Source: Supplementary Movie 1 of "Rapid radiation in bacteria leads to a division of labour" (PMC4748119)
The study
The authors grow colonies of P. fluorescens Pf0-1 on agar and study two strains: M, whose colonies are mucoid (it secretes a glucose-based polymer), and D, a genetic variant of M whose colonies are dry and wrinkly. They ask how the two behave when grown together.

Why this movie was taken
To watch the edge of a mixed colony directly. M and D were mixed 1:1, spotted on agar and filmed on day 5 in the Petri dish, without a coverslip. M cells are green and D cells are red (fluorescent proteins). To limit photobleaching only green was acquired, except in the last frame, which has both channels; before that, D cells cannot be seen and black areas may contain them. Single panel, confocal stacks rendered in 3D, with X, Y and Z axes printed in µm (X and Y about 250 µm). One image every 10 min; the file repeats frames, with about 11 distinct images.

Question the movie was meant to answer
How do the M cells at the colony edge change in position and shape over time, and where are the two strains relative to each other in the last frame?

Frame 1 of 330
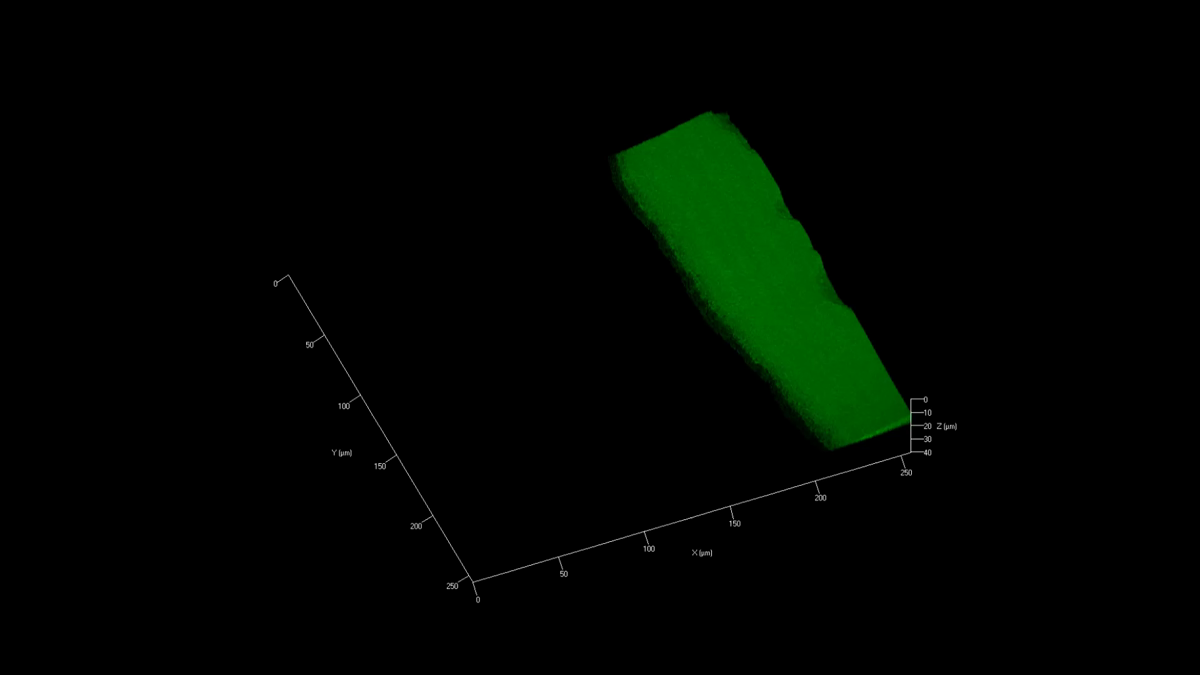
Pseudomonas fluorescens grows here as a crowded colony on agar, where cells take nutrients from below and oxygen from above. Growth and division inside such a pack push neighbours outward, so the edge, next to free space, is usually the favoured place to be. Two closely related strains share this colony: M, which secretes a glucose-based polymer that probably swells with water and may lubricate or push cells, and D, a dry, wrinkly variant whose cells may adhere more tightly, though that is a guess. In related work on this species, neither type spreads alone but a mixed colony does (PMC9600634), so the edge is where their cooperation, if any, should show.

On day 5, the M cells already form a dense, continuous sheet rather than scattered cells mixed with gaps, which suggests the initial 1:1 mixture has sorted locally into an M-rich domain. The sheet reaches about 45–70 µm in from one side of the field and has a gently bowed front with no fingers. M signal fades over the last few micrometres of that front, consistent with a thinning margin. The straight ends are where the imaged volume stops. Beyond the front there could be bare agar or unseen D cells, so its outward direction and any movement remain to be established.

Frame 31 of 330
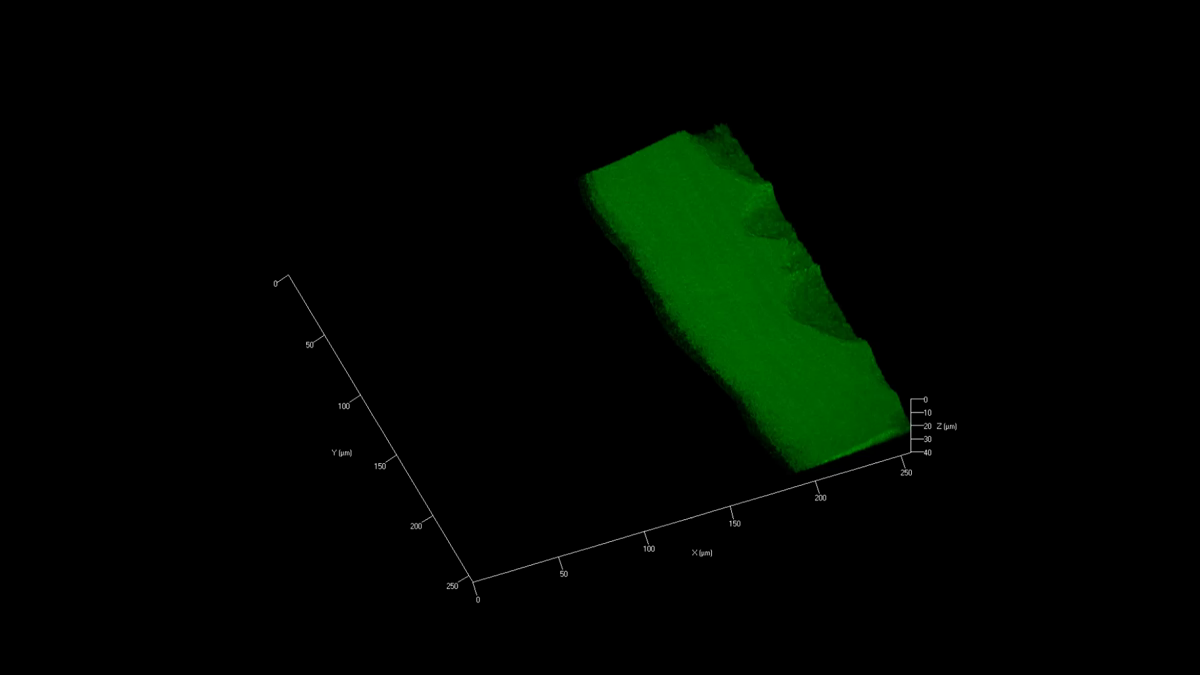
The M cells are probably moving as a cohesive mass. Over about 10 minutes their front advances roughly 17–20 µm into the dark space along its whole length, keeping its gentle bow. The shallow notches at the rear of the sheet are carried the same way, toward the edge, by a similar distance, and now show as dim, scalloped hollows. Because front and rear shift together, the cells look pushed from behind rather than multiplying only at the margin, and several cell lengths in 10 minutes is fast for division at the edge alone. Swelling of the secreted polymer, with growth deeper in the colony, could supply that pressure, though this is a guess.

The whole sheet, base included, also sits about 9 µm nearer the bottom of the imaged volume, which fits a change of focus better than sinking cells. A sideways stage drift cannot be ruled out yet without a fixed landmark. The hollows hold less M signal: they may be dips in the surface or pockets of unseen D cells.

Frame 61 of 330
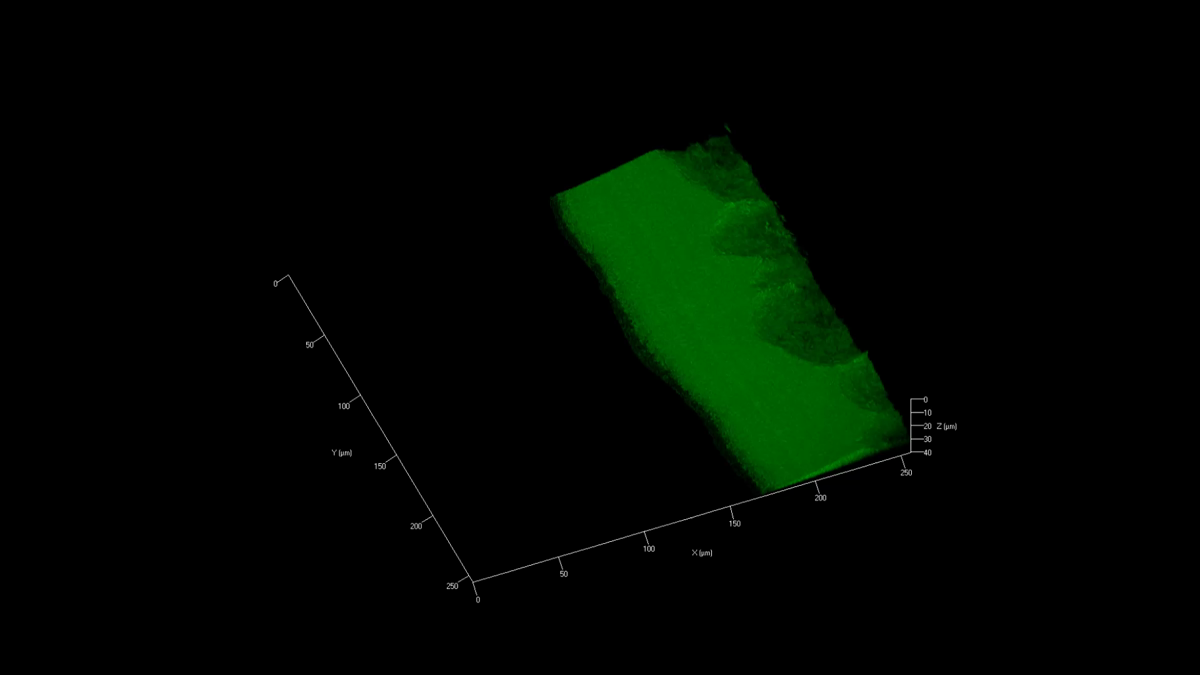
The M cells keep moving outward as a coherent band rather than widening it by growth at the front. Their front advances a further 15–20 µm in about 10 minutes, close to the previous pace, and the inner edges of the rear hollows follow by a similar distance, so the dense band between them stays about as broad. A strip deeper in the colony has meanwhile moved into view, where the hollows are larger and another appears beside the last one.

Dense M tongues separate these rounded hollows, which still contain weak, streaky M signal. That suggests thinner or deeper M cells, perhaps around unseen D patches that push from behind while polymer-rich M cells slide ahead, though this is a guess.

The front bulges slightly more mid-length, hinting at uneven local advance that a rigid shift alone would not give. The surface also sits several micrometres lower, so drift could still contribute.

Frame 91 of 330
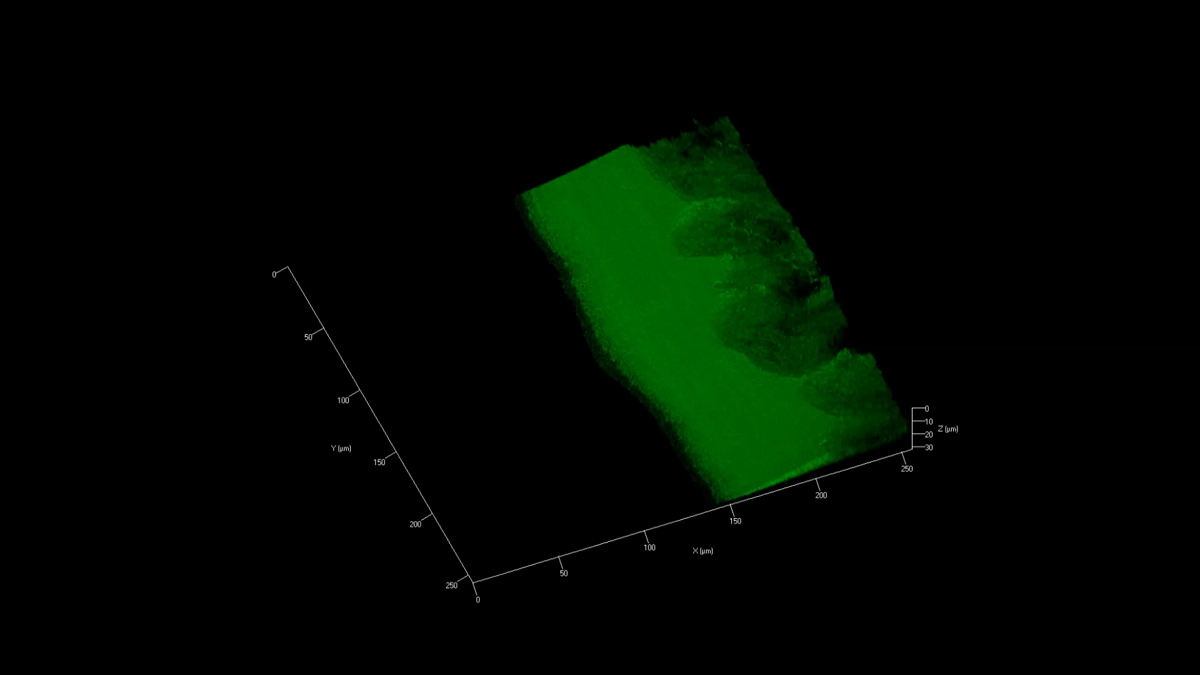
The M cells keep flowing outward as one mass, slightly faster than before, but no longer evenly: in 10 minutes the front gains about 16–19 µm at its low-Y end and up to 24 µm at its high-Y end. That is roughly a cell length per minute. The rounded inner edges of the hollows follow by about 18–21 µm, so the dense M band roughly keeps its width. Its material is being carried along, not built up at the rim, and the slight mid-length bulge persists. A graded advance like this is hard to get from a simple sideways shift of the stage, and suggests that the push or the drag varies along the edge.

The strip now in view behind the band is mostly M-poor. The hollows are sharply bounded lobes, rounded toward the front, separated by narrowing M tongues and crossed by thin M streaks, with nearly dark patches deeper in. This fits M cells squeezed between unseen D clusters and gathering ahead of them, perhaps driven by polymer swelling, but D's presence there is still a guess.

The imaged volume is shallower here, so heights should not be compared with the earlier frames.

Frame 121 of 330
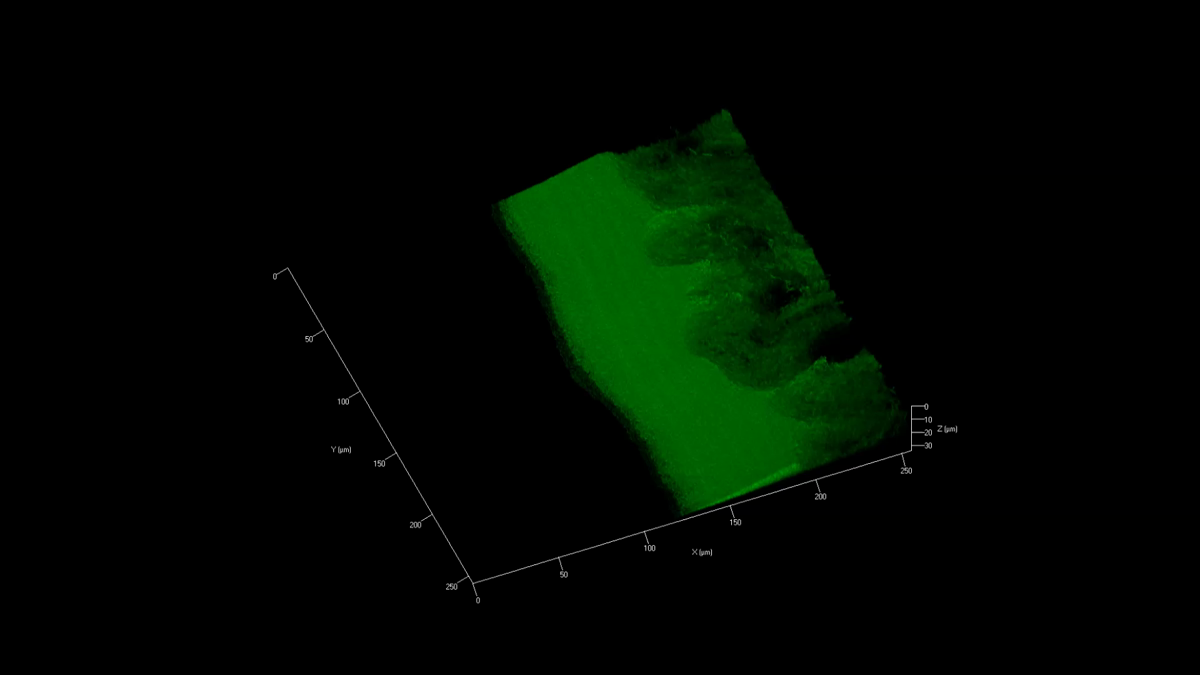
The M cells keep streaming outward as a belt of nearly constant width, its front gaining roughly 15–22 µm in about 10 minutes, similar to or slightly slower than the last interval. The advance is uneven: the belt moves somewhat farther at its high-Y end than at its low-Y end. A small bright M cluster in a tongue between hollows moves only about 13–15 µm, while the neighbouring hollow's rounded tip moves about 17. By rough measurement, then, the material is deforming as it moves, as expected for a soft, polymer-rich mass under pressure from behind. Simple stage drift would not produce these differences.

Another almost M-free pocket has come into view deep in the colony, behind a narrow M ridge. The lobes keep their sharp, rounded leading borders instead of mixing with the belt, consistent with cohesive D clusters trailing M cells, but D remains unseen. Swelling polymer and growth deeper inside could both drive the flow.

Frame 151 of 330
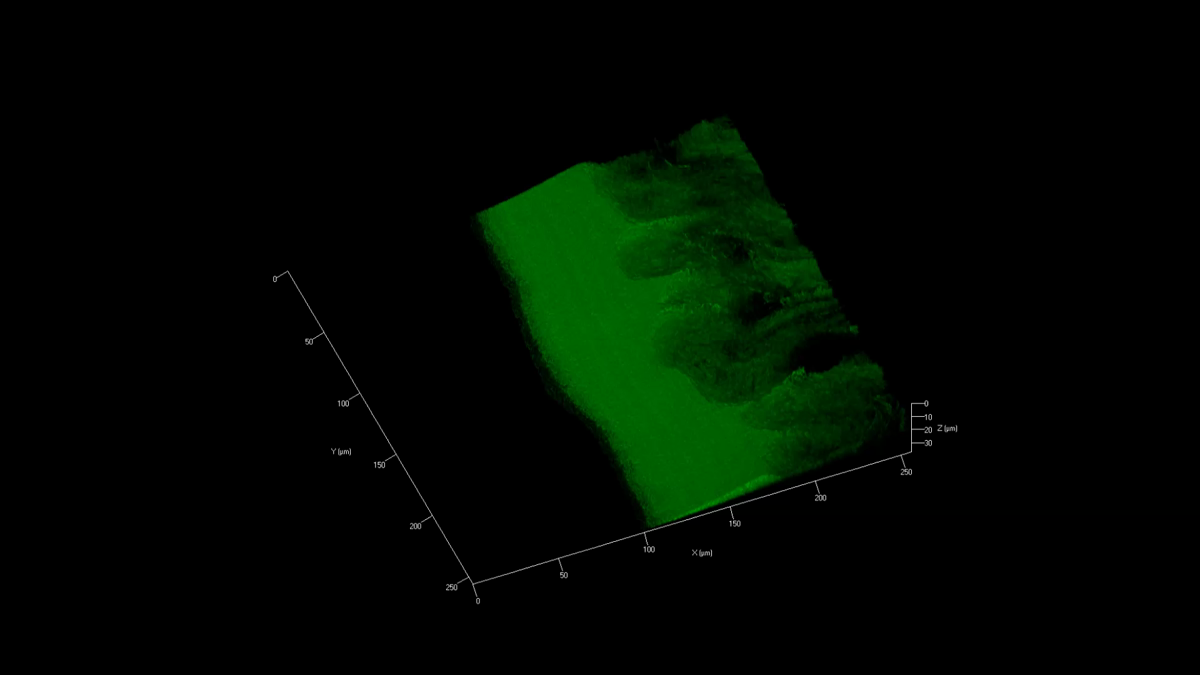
The M cells keep flowing outward together, with no sign of the push running down. Their front gains roughly 13 to 20 µm in about 10 minutes, again most at the high-Y end, and the hollows' rounded tips follow by about 16 to 18 µm. The belt keeps nearly the same width and its bulge, so cells are still being carried forward as a body.

Deeper material lags slightly: the M cluster in the tongue and the nearly M-free pocket both move about 13 to 14 µm. If these rough values hold, the mass is being stretched along its path, as expected for a soft, swelling material that speeds up toward free space. The M streaks newly in view around the deep pocket run roughly along the flow, which fits M cells drawn out into thin strands between obstacles. The lobes keep their shape as they travel, so whatever fills them, probably cohesive D clusters, seems to be carried with the flow rather than blocking it.

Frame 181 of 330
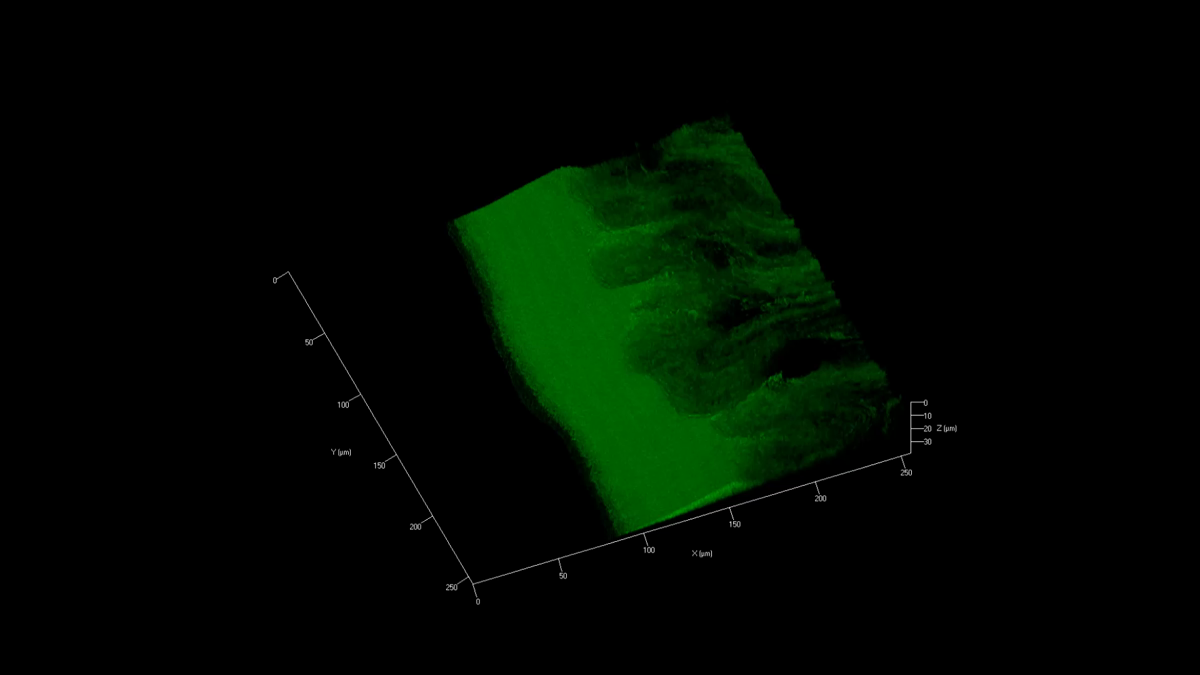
The M cells keep flowing outward as one belt, at a similar pace: the front gains roughly 13–14 µm at the low-Y end and up to 18 µm at the high-Y end. The rounded lobes follow with the same bias, about 15–16 µm for the low-Y ones and 17–18 µm for those nearer high Y. This uneven motion therefore runs through belt and lobes alike, as if the deeper supply of pressure, or drag from the agar, varies along the edge.

The M clusters in the tongues and the deep pocket again move only about 12–13 µm, so the lag of deeper material is consistent and the mass is being stretched along the flow. Further back, M cells entering view form finer strands between M-poor bands. Those toward high Y run nearly parallel to the flow, consistent with cells being drawn out as they pass obstacles, but those deep on the low-Y side already curve, so the material there is also bending or shearing. The lobes still do not break through the belt. If D fills them, it remains behind M cells that hold the front.

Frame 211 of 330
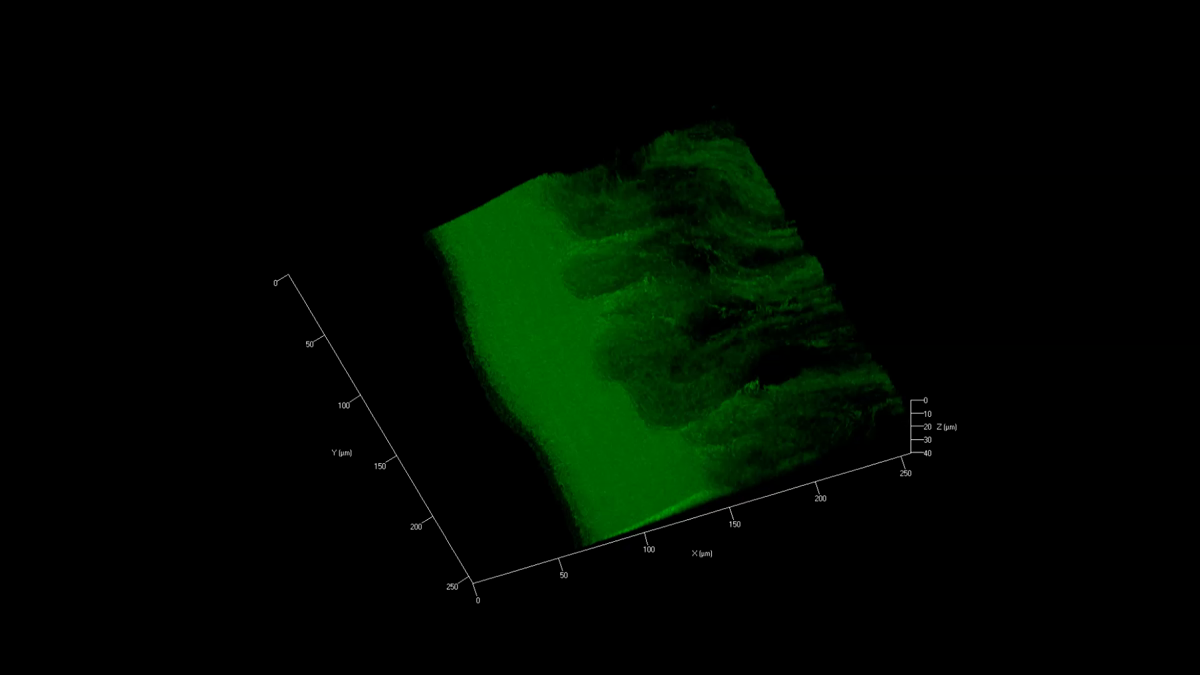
The M cells keep advancing outward as one belt, at about the same pace as in the last interval: the front gains roughly 13–15 µm at its low-Y end and 18–19 µm at its high-Y end. The lobe tips follow by about 17–18 µm, so the belt loses little of its width. Seven intervals of nearly steady advance suggest a sustained source of pressure deeper in the colony, such as continuing polymer secretion and swelling, rather than one brief release, though the movie does not show the source.

The M clusters in the tongues move only about 12–14 µm, again lagging the lobe tips, and the M strands deepest in view only about 7–11 µm. Speed therefore falls steadily with distance behind the edge, which means the mass is stretching toward free space. The strands now exposed deep at the low-Y side are strongly curved and wavy and are among the slowest, so the material there probably bends or shears around M-poor regions or drags on the agar. These regions, perhaps cohesive D clusters, still keep smooth borders and remain behind the M belt.

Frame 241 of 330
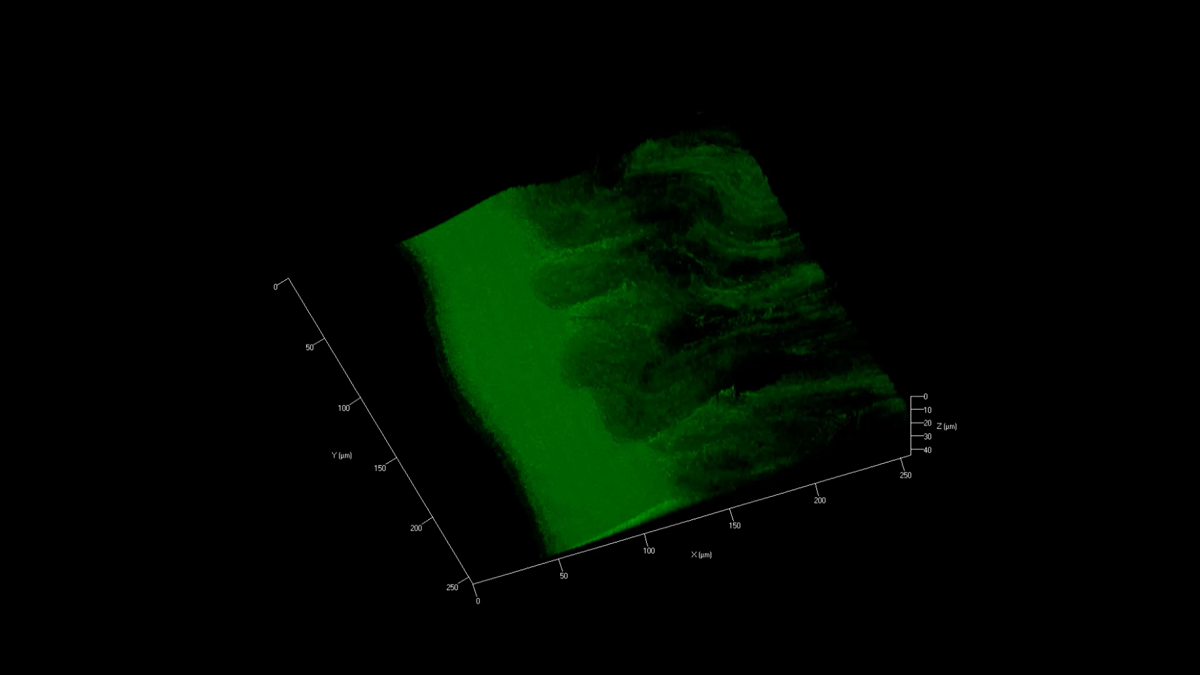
The M cells continue to flow outward as one belt at an undiminished pace. Their front gains roughly 11–15 µm at its low-Y end and about 19–20 µm at its high-Y end, and the lobe tips follow by about 17–20 µm. Summed over about 80 minutes, the advance is roughly 120 µm at low Y and 160 µm at high Y, about twice the belt's width. The entire belt now occupies ground that lay ahead of the front at the start, so the M cells were carried there, not added by division at the rim. The belt has narrowed only slightly on the way.

The M clusters in the tongues again lag, at about 12–14 µm, and the strands deep on the low-Y side move only about 8–11 µm, roughly half the pace of the lobes. There, more M strands are exposed, and they curve into nested, almost hairpin folds, while those toward high Y stay straighter. This suggests that the material folds or shears where the flow is uneven, perhaps around stiffer D clusters or where it drags on the agar. The smooth lobes still ride behind the belt without breaking through, but D remains unseen.

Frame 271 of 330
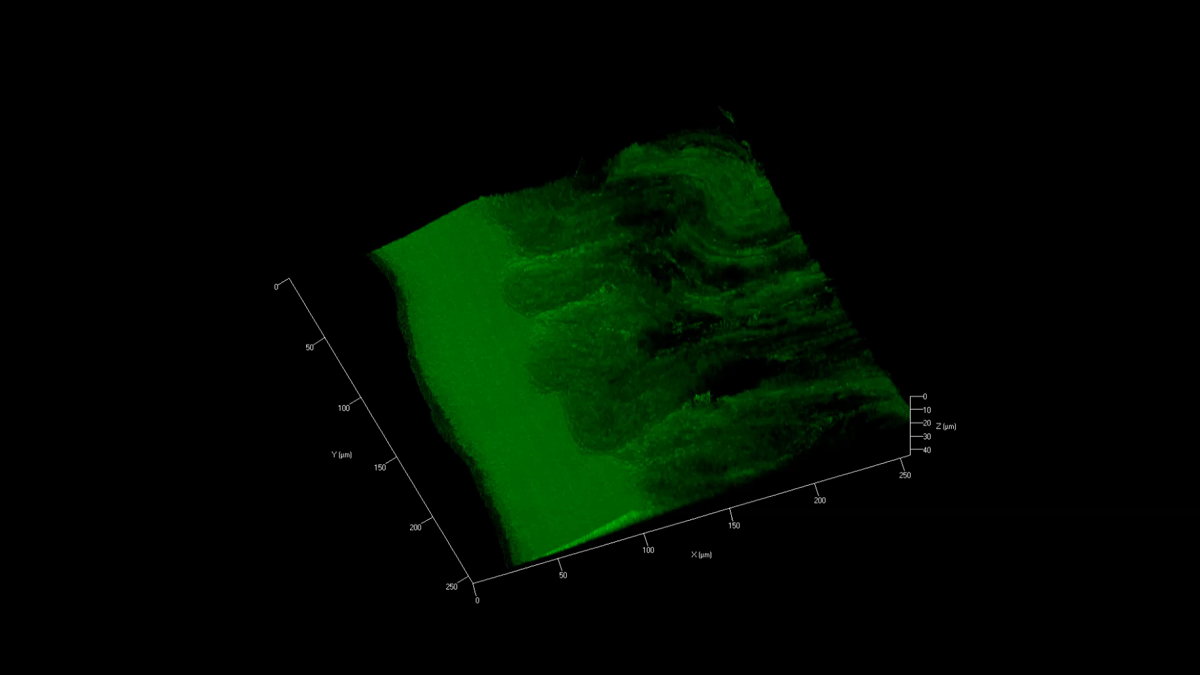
The M cells are still flowing outward as one belt. The front gains roughly 17–19 µm at its low-Y end and about 20–22 µm at its high-Y end, but the lobe tips follow by about 16–19 µm, as before, so the interior has not sped up. The M signal is brighter throughout this frame, belt included, and that may exaggerate the front's gain a little. The M clusters in the tongues move only about 11–14 µm, and the tongue ahead of them is visibly longer. This is clearer evidence that the mass stretches toward free space, as a polymer-rich material under sustained pressure probably would.

Deep on the low-Y side, the M strands trace a stronger S-shaped fold and advance only about 6–10 µm, slightly less than before. Material far behind the edge is thus slowing while the edge keeps its pace, which fits drag on the agar or pressure being spent near the edge, though neither is measured.

The fine, speckled M signal in the lobes also looks stronger, but since the belt brightened too, this does not show M cells invading them. The lobes are M-poor rather than M-free, and D's presence there remains a guess.

